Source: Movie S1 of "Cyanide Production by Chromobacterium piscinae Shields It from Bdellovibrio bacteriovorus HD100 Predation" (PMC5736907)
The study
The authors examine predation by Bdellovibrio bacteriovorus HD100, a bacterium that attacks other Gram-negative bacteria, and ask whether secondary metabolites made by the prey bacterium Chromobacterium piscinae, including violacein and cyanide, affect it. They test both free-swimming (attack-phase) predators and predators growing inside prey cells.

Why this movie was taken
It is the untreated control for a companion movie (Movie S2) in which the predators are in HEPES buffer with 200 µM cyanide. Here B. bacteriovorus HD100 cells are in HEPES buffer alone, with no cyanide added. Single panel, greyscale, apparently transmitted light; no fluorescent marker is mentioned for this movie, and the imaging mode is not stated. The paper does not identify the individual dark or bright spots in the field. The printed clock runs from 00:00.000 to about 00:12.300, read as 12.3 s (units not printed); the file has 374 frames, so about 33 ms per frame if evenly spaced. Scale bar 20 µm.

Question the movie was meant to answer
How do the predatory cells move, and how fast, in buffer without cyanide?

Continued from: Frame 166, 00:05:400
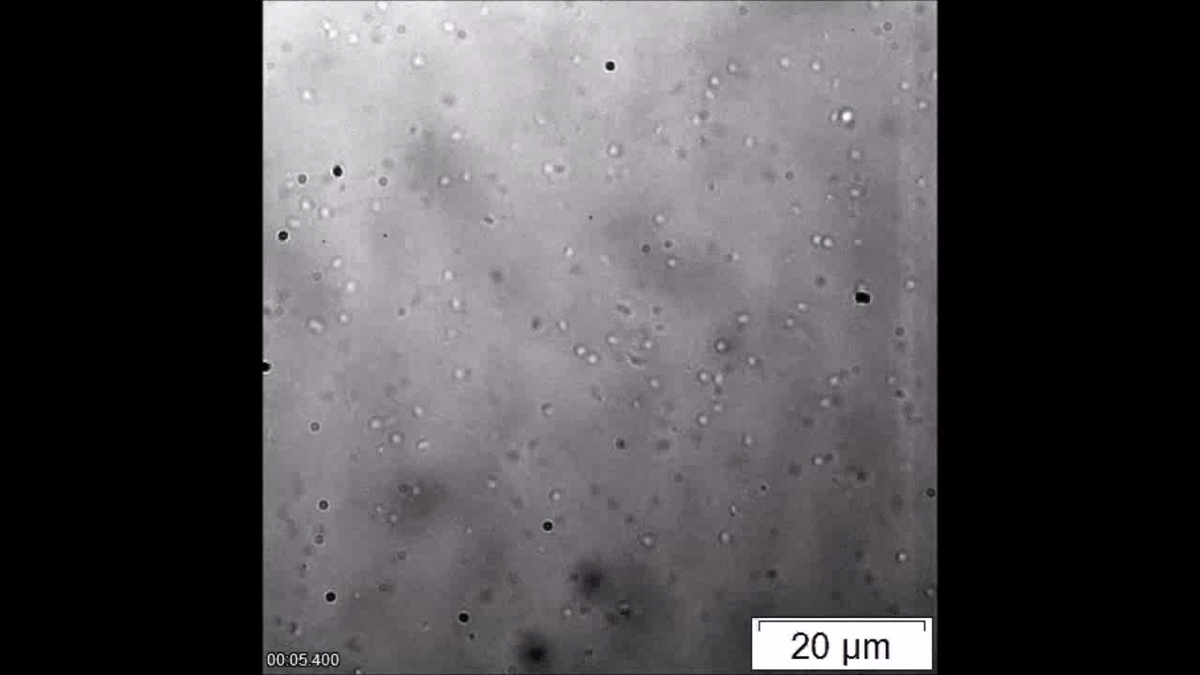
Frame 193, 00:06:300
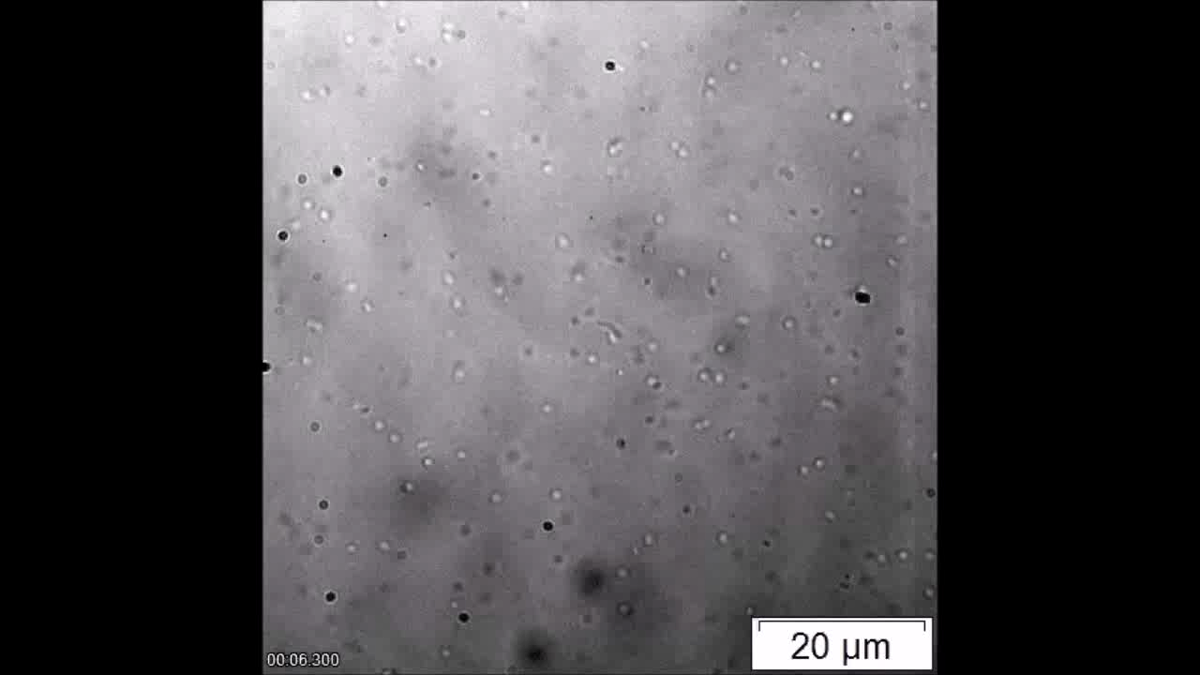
The clearest single sign of sustained propulsion comes here. From about 5.6 s a dark predator runs up and left from left of centre, covering about 18 µm by 6.3 s at roughly 26 µm/s in the focal plane, along a nearly straight path. Diffusion should give only about 1 µm in that time and the slow drift about 3 µm, so its motor must have turned almost without pause. Others swim at about 20 µm/s in other directions, including downward.

The slow transport continues, but a uniform current cannot fully explain it. The short dark rod moves mainly upward, with slight leftward motion, covering about 5.5 µm in 0.9 s; the bright body to its left moves mainly left, about 3.4 µm. Their courses diverge by about 45°, probably more than diffusion would give. Shear near the glass, or weak or mostly vertical swimming added to a current, could account for this. The rod turns as it travels and ends as a dot, so it is probably tumbling end-on.

The long body drifts up and left at about 4–5 µm/s and shows a sinuous outline about 3 µm long. It could be an elongated predator or two cells in contact. One held body near the top centre gains a second lobe by about 5.7 s and keeps it to the end; a lodged swimmer or a pivoting cell are both possible.

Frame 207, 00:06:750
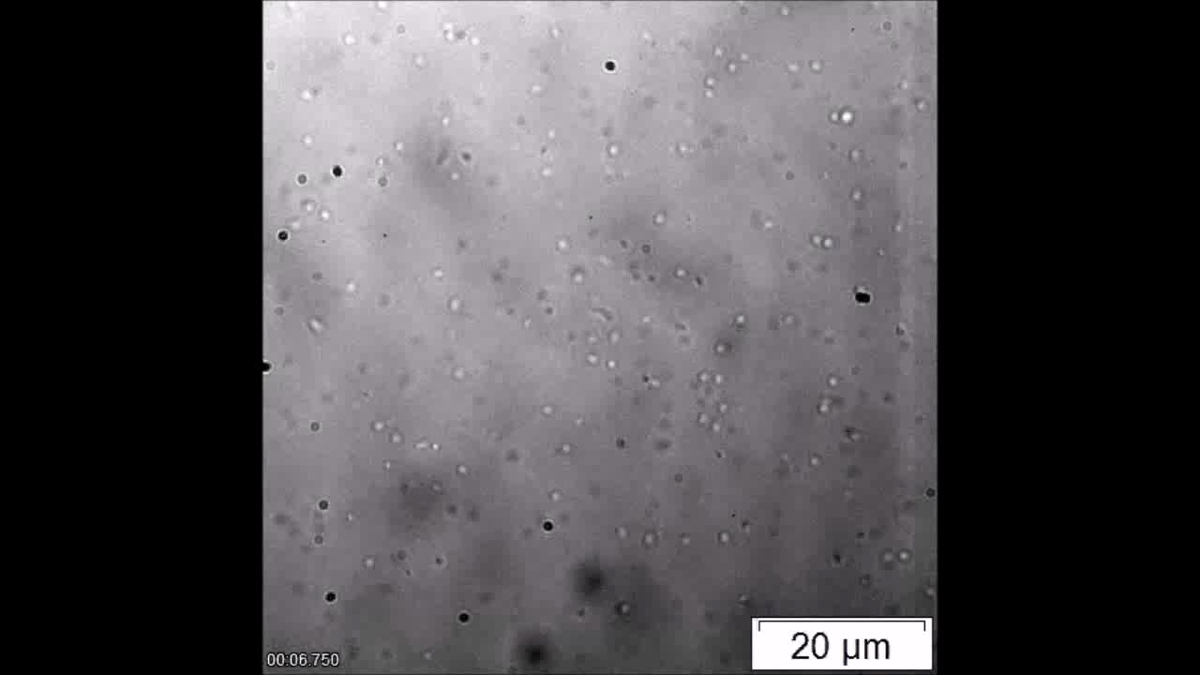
A swimmer meets a resting predator and the resting place empties. In the left half of the field, a bright body that has held still for about 3 s is approached from the right by another moving at about 20 µm/s. The two overlap by 6.6 s, and within 0.1 s only one body remains, displaced from the site by about a micrometre. The collision may have knocked the cell off the glass, or it may have left at that moment by chance. Near the top centre, the second lobe noted earlier also disappears, so a visiting swimmer or a pivoting cell fits better than one permanently lodged.

Further right, another resting body wobbles by up to about 0.8 µm between 50 ms steps, and its long axis turns from steep to nearly lying across by 6.75 s. A loosely tethered cell turned by its own motor would fit, though neighbouring swimmers could confuse the outline.

Slow transport continues: the long body moves up and left by about 2 µm, and the dark traveller about 2.5 µm, mostly upward (5–6 µm/s). It is a short rod again, supporting tumbling. Bodies gather beneath a held pair, but transport and chance encounters could explain that; attachment is not shown.

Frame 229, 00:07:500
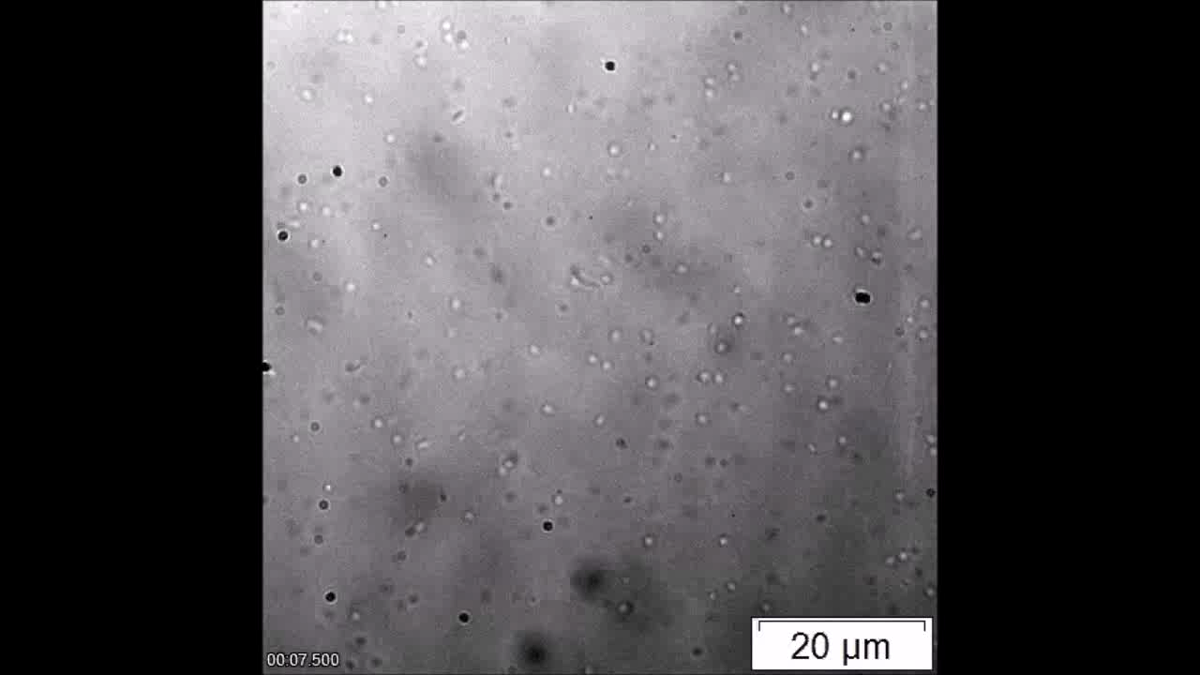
The predators keep exchanging places, so swimming in buffer continues, at about 21 µm/s for bodies that can be followed. The gathering beneath the held pair loosens within 0.15–0.2 s: one member swims up and right at about 14 µm/s, another moves down and left against the drift, and the pair plus one cell below it stay in place to the end. Another body visits at about 7.1–7.2 s and leaves. Swimmers meeting adhered cells by chance would explain this better than lasting attachment.

One predator is seen to stop. To the lower right of that group, a bright body moves right until about 6.9 s, then comes back left by about 2.7 µm in 0.2 s (roughly 14 µm/s). By 7.1 s it halts, and it stays within about half a micrometre to the end, whereas a free, unpowered cell should diffuse roughly 0.8 µm and drift further. A swimmer that reversed and was caught by the glass would fit; two cells exchanging during the turn are possible. Close by, a cell that had rested for about 2.5 s slips away into the slow upward drift, so holding can end as well as begin.

The long body drifts about 5 µm, now mainly upward (6–7 µm/s), and bends as it comes beside a bright body. Capture is not shown.

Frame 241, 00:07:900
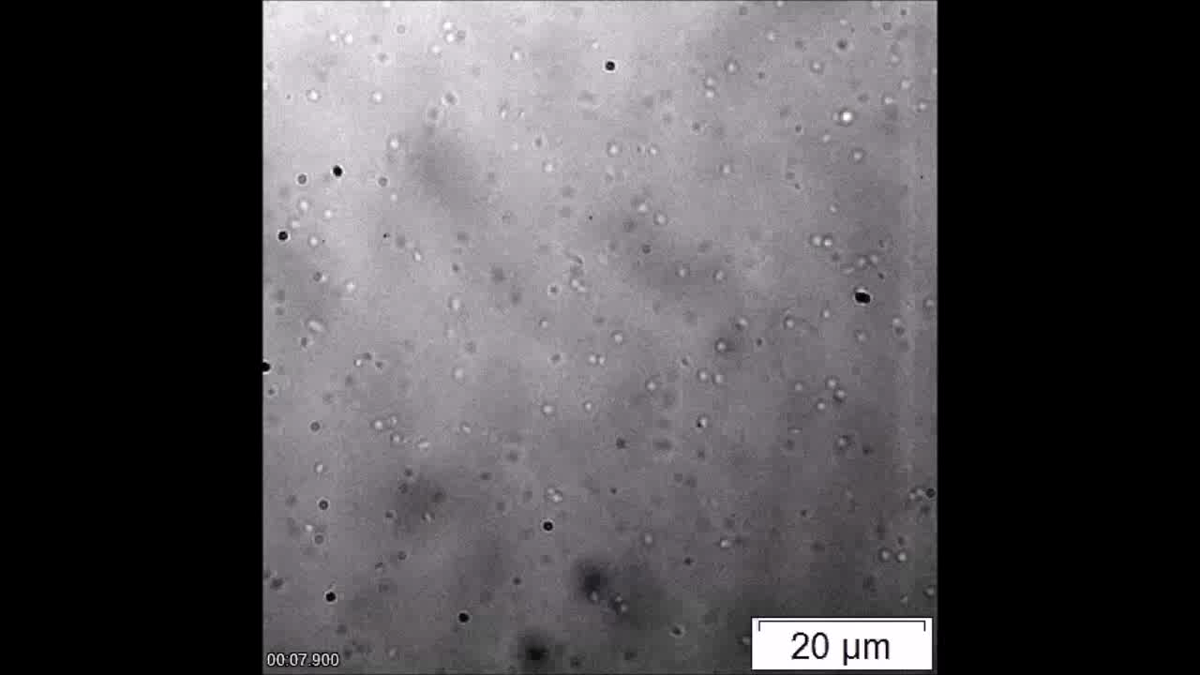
A swimmer settles among adhered predators. On the right, a body reaches a held pair at about 7.65–7.75 s, turning from dark to bright as it does so. From 7.8 s it sits between them, beside a defocused grey body that was already there. The contrast change probably means that it came to the depth of the held cells. So far it holds for only about 0.1 s, which cannot show firm attachment.

The predators are still swimming in buffer, and two dark bodies move against the slow drift, so they are probably driven by their own flagella. In the lower field, one goes up and right by about 2.8 µm in 0.15 s (roughly 18 µm/s), while another dark body to its right drifts steadily left at about 5 µm/s. Further up, a short dark rod separates from beside a stationary bright body, heading down and right by about 2 µm in 0.2 s. The bright body stays put, so this looks like another brief contact or overlap, not attachment.

The long body drifts up and left by another 2–3 µm, leaving the bright neighbour's position. No capture followed their meeting.

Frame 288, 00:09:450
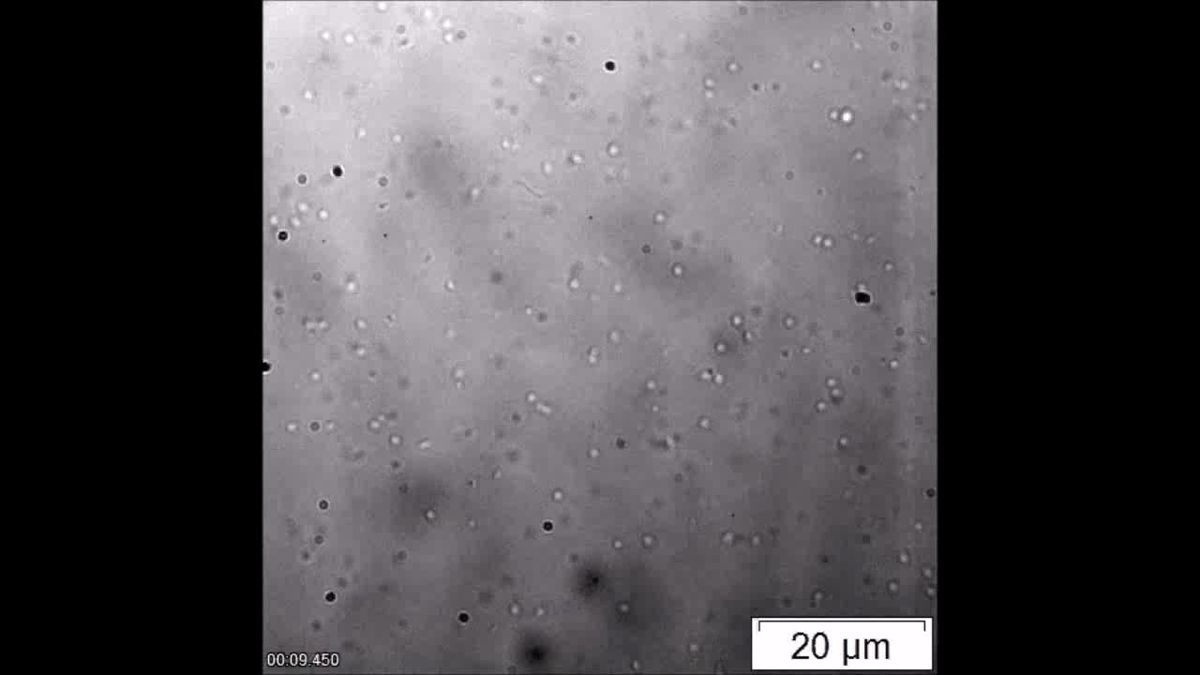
The mobile and held groups are not fixed: a predator now comes off the glass. Left of centre, a bright body that has held its place since the start is briefly overlapped by a dark passing body at about 8.7 s. The visitor leaves up and left, and from about 8.9 s the held body itself begins to move, mainly upward by about 2 µm, reaching roughly 5 µm/s, the speed of the slow transport. Continuous steps show the same body leaving and its old place staying empty, so release into the current is likely. The encounter may have loosened it, though one case cannot show this. The cell that settled beside a held pair near 7.8 s stays there throughout. Near the centre, one member of a small held group shifts by about a micrometre around its neighbour; it may be pivoting on a tether.

Fast swimming persists, at about 19 µm/s for the bodies that can be followed. One dark predator runs up and right from near the centre, covering about 18 µm in 0.6 s (30 µm/s), across the drift.

The long body travels about 10 µm up and left (6–7 µm/s), fades near 8.9 s, then sharpens into a thin, wavy filament about 4 µm long. That makes two touching cells less likely than one elongated cell, perhaps an unusually long predator or another bacterium. No flagellum is resolved.

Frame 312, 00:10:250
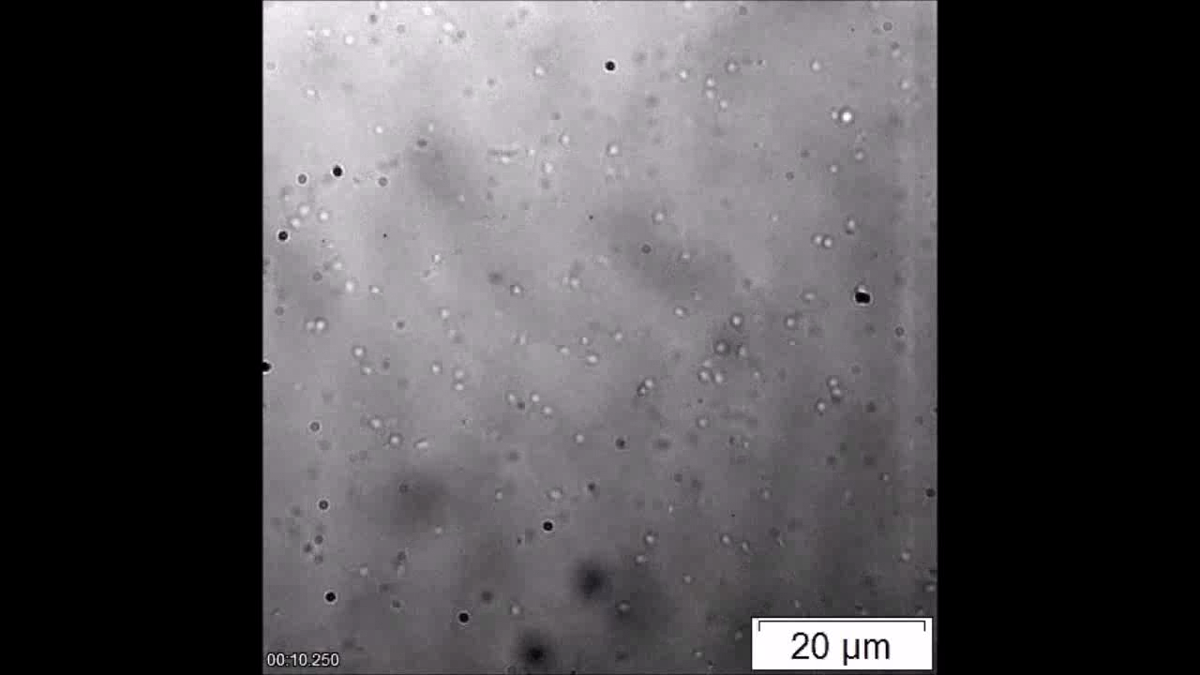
The predators still generate thrust in buffer, and a swimmer now appears to cross a drifting cell without staying with it. Left of centre, the bright body that may have left the glass earlier keeps moving mainly upward, about 3 µm by 10.0 s (5–6 µm/s). This supports its having been released into the slow current. From 9.85 s another body approaches from the upper right, overlaps it at 10.1 s as one elongated spot, and by 10.25 s a fainter body lies below and to the left. If these are one cell, it covers about 8 µm in 0.4 s, roughly 20 µm/s, partly against the drift, which requires its own motor. A rebound or mismatch is possible, but lasting attachment is not shown.

The long body travels another 5 µm up and left (6–7 µm/s), rotating from oblique to nearly horizontal. That steady pace still fits passive transport. Several neighbouring bodies hold still, so the adhered group persists.

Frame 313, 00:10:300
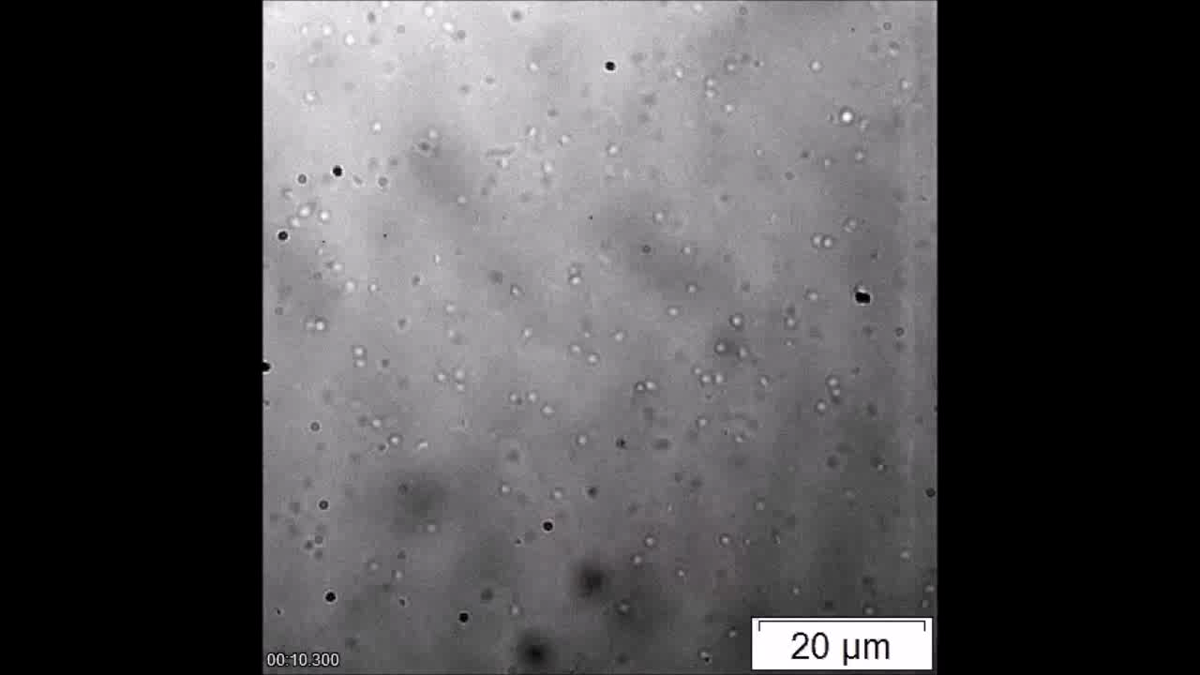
The predators keep swimming in buffer over these 50 ms, and the diverging steps again point to separate flagellar motors. Right of centre, the upper member of a trio moves about 1.5 µm down and left while its two partners stay nearly in place. A body just to its right moves about 1.1 µm down and right, and another farther below moves about 1.6 µm, mostly downward. These steps imply roughly 20–30 µm/s in the focal plane, whereas diffusion should give about 0.3 µm, and their downward courses oppose the slow drift. Each match is a single step, so the speeds remain tentative.

Left of centre, the drifting body stays near its place, while the faint body below it is gone. A dark spot lies nearly 2 µm farther down and left, probably the same swimmer continuing past at another depth. If so, this weakens lasting attachment, though a different cell is possible. The long body barely shifts, as its slow transport predicts.

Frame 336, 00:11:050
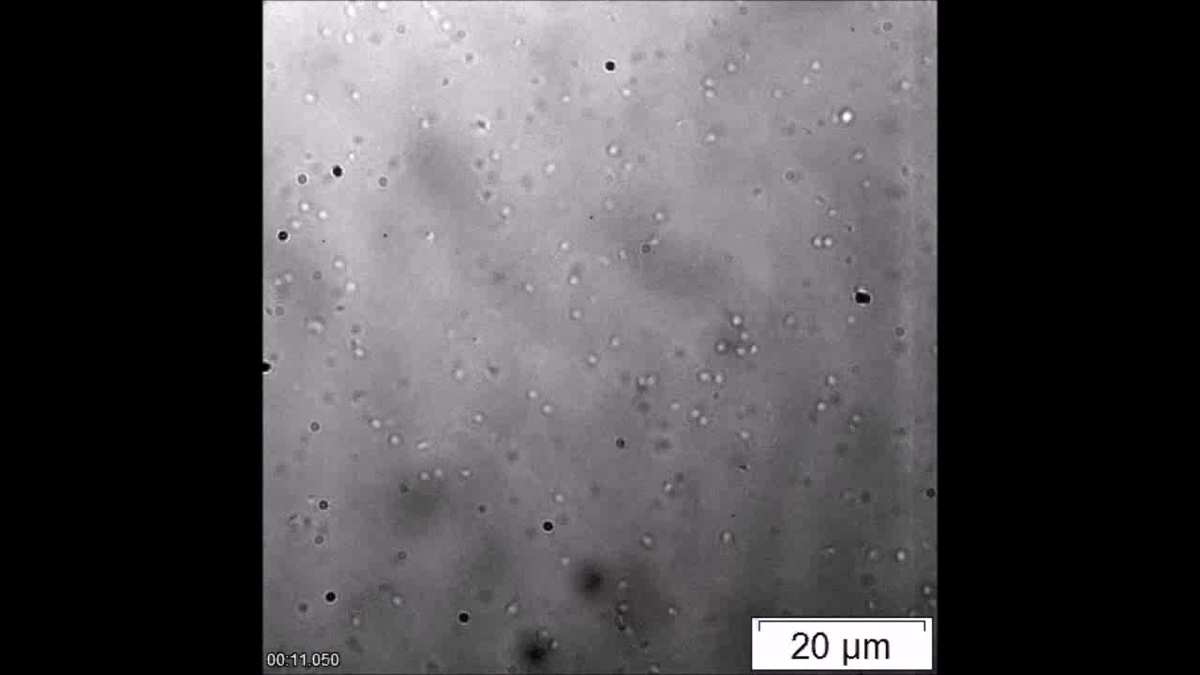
The long body keeps riding the slow transport but tips strongly out of the focal plane, supporting a single elongated cell that tumbles as it drifts. It travels about 4 µm up and left in 0.75 s (5–6 µm/s), bends slightly at first, then shortens after about 10.7 s from roughly 3 µm to a compact bright-and-dark spot. Tilting toward end-on would explain this better than shrinkage. Rotational diffusion alone should rarely turn so long a rod this far in a few tenths of a second, so shear in the current or its own flagellum probably helps.

The body that left the glass also keeps moving upward and slightly left, about 3 µm (4 µm/s), as a released cell should.

Adhesion keeps turning over. On the right, the cell that settled beside a held pair at about 7.8 s is gone by 11.0 s, so it rested there for about 3 s and then left. Right of centre, two more bright bodies join a held group by the end, but gathering is not attachment. No overall slowing is apparent: bodies that can be followed still swim at about 19 µm/s in the focal plane.

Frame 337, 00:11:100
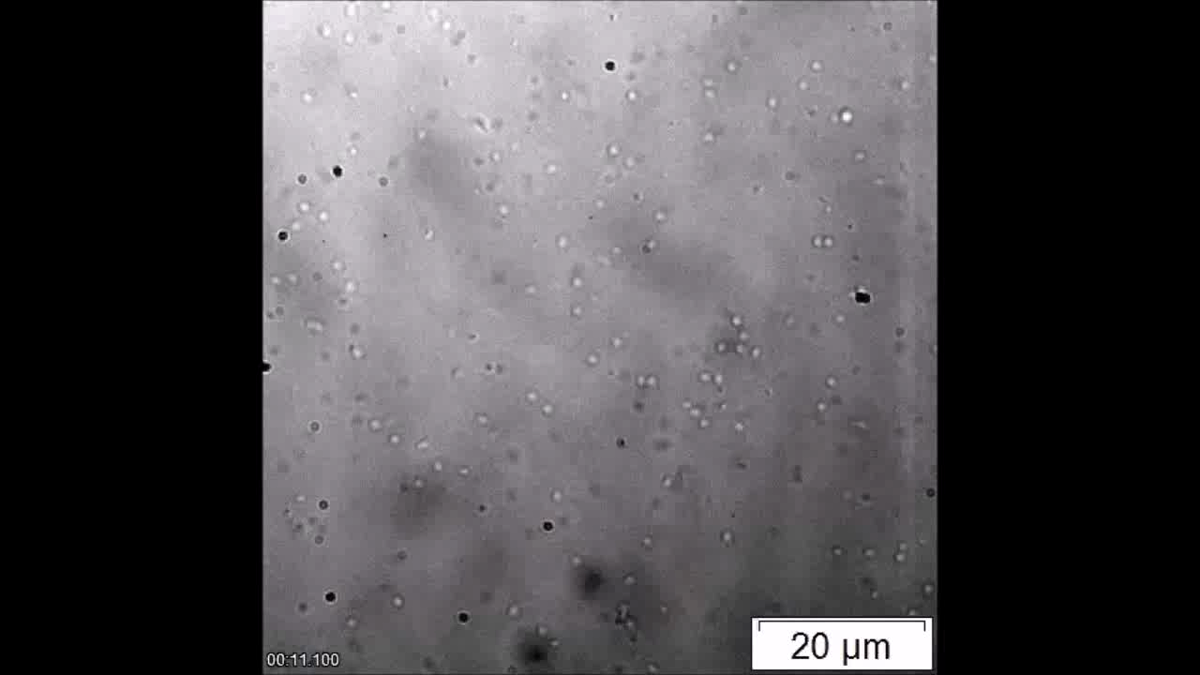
The predators are still generating thrust in buffer, and their motors show no sign of failing this late in the clip. Right of centre, one bright body moves about 1.3 µm toward an adhered pair, while another, below and to the right, moves about 1.1 µm up and left. In the upper right, a faint body probably moves about 1.2 µm down and left and brightens, so it may also be changing depth. These steps imply roughly 20–27 µm/s in the focal plane, against about 0.3 µm expected from diffusion. Their different headings again favour separate flagella over a shared current, though each match is a single step.

In the lower right, a second body appears beside a nearly stationary one. It is probably a swimmer arriving or entering focus; attachment is not shown. The long body barely moves but looks slightly extended again, which tentatively supports tilting rather than shrinkage.

